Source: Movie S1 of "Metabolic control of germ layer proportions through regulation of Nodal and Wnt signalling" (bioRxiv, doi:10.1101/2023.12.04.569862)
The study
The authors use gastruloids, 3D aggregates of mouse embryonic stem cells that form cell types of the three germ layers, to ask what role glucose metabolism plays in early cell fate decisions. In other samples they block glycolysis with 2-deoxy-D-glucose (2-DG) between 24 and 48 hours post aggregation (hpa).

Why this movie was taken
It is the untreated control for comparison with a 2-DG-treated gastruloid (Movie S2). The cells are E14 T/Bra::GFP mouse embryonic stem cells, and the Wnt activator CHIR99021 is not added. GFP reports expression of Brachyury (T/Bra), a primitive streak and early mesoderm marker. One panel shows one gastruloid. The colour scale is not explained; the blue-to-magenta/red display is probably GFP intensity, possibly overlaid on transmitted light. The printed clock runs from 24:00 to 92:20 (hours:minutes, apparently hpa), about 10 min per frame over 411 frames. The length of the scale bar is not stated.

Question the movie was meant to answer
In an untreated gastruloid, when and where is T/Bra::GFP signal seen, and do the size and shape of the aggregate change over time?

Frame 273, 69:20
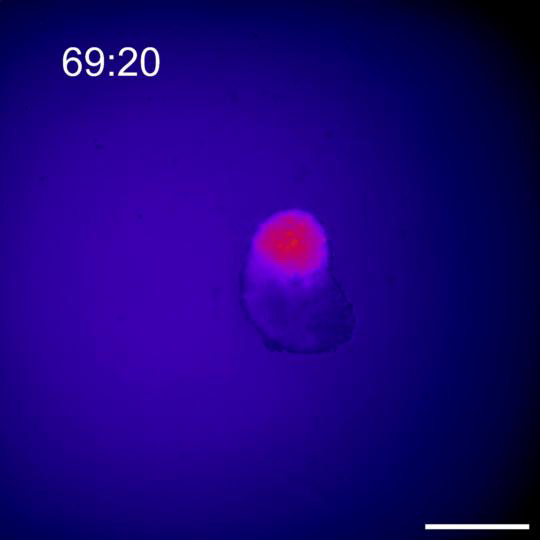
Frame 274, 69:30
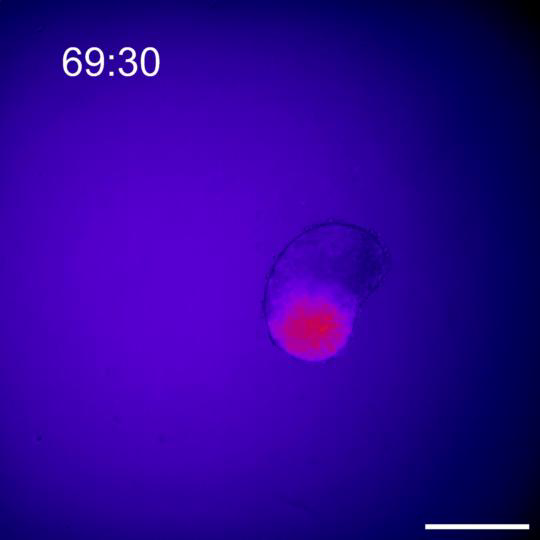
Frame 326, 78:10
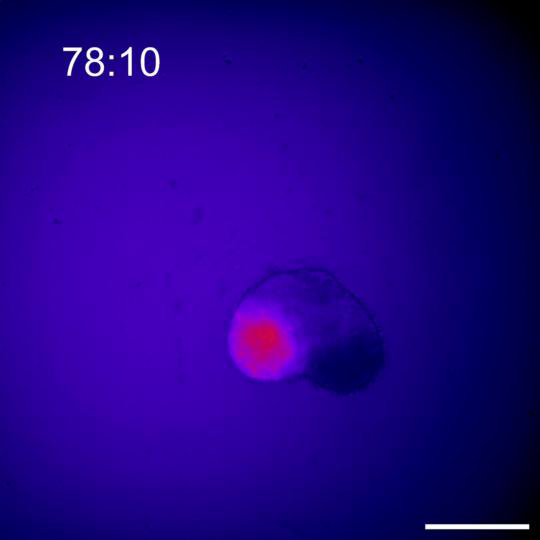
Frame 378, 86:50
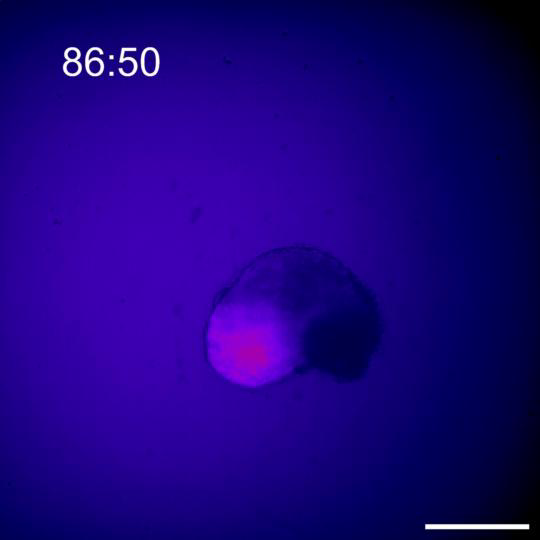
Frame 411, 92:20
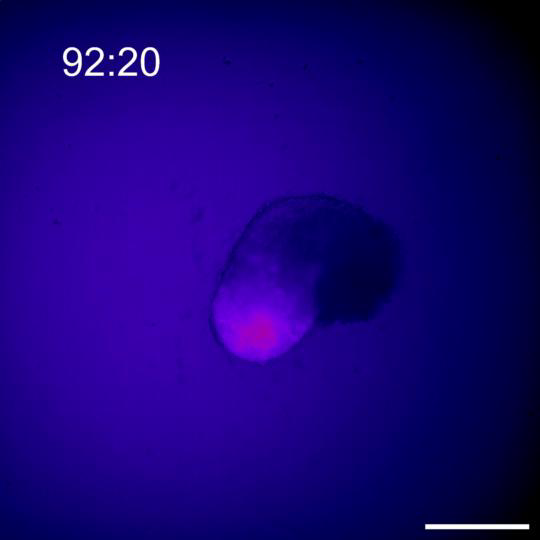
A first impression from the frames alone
The T-low tissue divides into a translucent, smooth-edged dome and an opaque, ragged lobe, giving three domains rather than two. Seen: from about 69:30 the T-low half is not uniform. The outer curve is a pale dome with a thin, dark, continuous rim. The far lobe is strongly dark with a beaded or ragged edge. The two keep their relative places as the body turns (74:40, 76:40, 82:30, 92:20). Inference: thickness alone need not give such different edges. The dome may be an epithelial layer around a lumen or loose tissue, while the lobe is dense, mesenchymal or carrying dead cells. That would be a second axis of pattern that T/Bra::GFP cannot report. The similar darkening noted in the 2-DG aggregate explains the darkness more easily than the division into two tissue types.

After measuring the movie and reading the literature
Dark zone spreads from gastruloid's T-low far lobe
In one untreated gastruloid (1 of 1), the tissue with little Brachyury signal is not uniform: from about 70 h its far lobe looks much darker against the background glow and the dark zone then spreads toward the paler outer curve, but the claimed smooth-versus-ragged edges were not confirmed, the cause is untested, and the paper's own stainings already show several tissues in this region.

First, what could not be tested: depth needs a z-stack, fate needs markers in this sample, and repetition needs a second control movie. None exists here, so the cause remains open and every count below is from one gastruloid.

A gastruloid makes a Brachyury-positive posterior pole and leaves T-low tissue at its other end. The first reader proposed that this tissue splits into a pale, smooth dome and a dark, ragged lobe, perhaps epithelium over a lumen beside dense or dying tissue.

The pale/dark division is there. The image carries a background glow that jumps at 46:50 and 69:30, and tissue without GFP appears as a shadow on it. Just before 69:20 the T-low core is almost uniform (R 0.82-1.03); by frame 330 it has two levels, 0.55 and 0.86. The dark point lies 100-130 degrees from the T pole in 132 of 137 frames while the body turns through about 98 degrees; at frame 270, with almost no contrast, it was 159. In 10 of 10 sampled frames the lobe has the largest light deficit at equal distance from the T peak, though at 305 the outermost curve is nearly as dark. The 2-DG body shows no left/right bias, against vignetting.

The partition is not stable. The fraction of the body with a clear deficit rises from 0.09 to 0.50 while the background fades, and the final distribution is a continuum. The area under a fixed ratio depends on an unknown display offset, and GFP wanes by about a quarter, which may unmask part of the spread. The edges do not reliably differ. The dome's rim is visible because its interior is pale; the lobe's rim is darker but lies against equally dark tissue. No lumen, epithelium or cell death is shown.

The 2-DG aggregate also passes through patchy sectors and darkens nearly throughout. Such aggregates are Sox2-rich with little Sox17 or T, so darkness cannot identify a fate. Greater depth at the lobe is almost as likely as a tissue difference; the width proxy barely discriminates.

The paper's text, as searched, does not discuss the shading, but its figures make a heterogeneous T-low region expected: Gata6/Eomes, Meox1 and Sox2 zones at 72 h, Sox17 structures at 96 h, bent controls with greyer anterior tissue. Later maps place several cell types in the anterior half.

I therefore read this as ordinary anterior-posterior subdivision, possibly with depth, seen through shading. Left as new is only the timed spread, in one gastruloid. Confocal depth with Gata6, Meox1, Sox17 and caspase-3 at 70, 78 and 92 h would decide it.

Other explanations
1) Thickness, stacking or folding in z (0.35): the deciding test, a depth measurement, cannot be run on a 2D movie. Inscribed width at lobe and dome is similar (91 and 110 px at 330) and the apparent loss per width is 3.4-4.8 times higher in the lobe at 305-411; R and local width correlate weakly and with mixed sign (-0.23 to 0.64). But in five of ten frames the proxy gives the same or almost the same width to both places, so it hardly discriminates.
2) Focus and reorientation at the 69:20-69:30 break (contributory): background rises 33 to 42 and the body turns; the contrast is first clear after it. AGAINST as whole cause: the dark zone grows for 20 h afterwards.
3) Waning GFP unmasking a shadow (contributory, about 0.1 as main cause): the T peak falls 94.6 to 68.4 over 275-411, which could make the dome look darker. It does not explain the lobe, dark at the same distance from T; weak GFP made in the dome remains possible.
4) Vignetting or display clipping (0.05): the lobe is always on the dimmer right side, and background correlates with R (0.67-0.84). AGAINST: absolute deficits agree and the 2-DG body shows equal left and right R (0.44, 0.43 at 411).
5) Epithelium around a lumen versus dense mesenchyme (0.1): no cavity outline identified; untested.
6) Dead cells (0.1): no death marker; untested.

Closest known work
Nearest: the source preprint itself (opened): same cells and arm; T-low tissue subdivided by markers in other samples. Left as new: only the timed, body-fixed spread of darkness in one gastruloid. PMC9033300 (passages opened): mouse gastruloids form an E-cadherin/Sox17 endoderm-like core by sorting and flow; it lies at the tip surrounded by T-Bra cells after a Chi pulse, unlike this T-distal lobe. PMC13623378 (passages opened): 26 gastruloids at 120 h; anterior half mainly somitic, presomitic and cardiac mesoderm, endoderm variable; markers, not opacity. PMC7619011 (keyword passages): 2-DG and mesoderm loss; nothing found on opacity. PMC12687332 (keyword search): abstract reports a larger anterior domain in home-made medium; no hit for dark, opaque or translucent.

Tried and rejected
Ragged-edge test, two ways: inconsistent. Inscribed width as thickness: too coarse. R<0.6 area as a size of the dark zone: offset-dependent, replaced by absolute deficit. Vignetting and glare: rejected as main causes. Segmentation failed at 250, 262 and 317; those rows were not relied on. Literature searches returned no paper on opacity of anterior gastruloid tissue; weak evidence of absence.

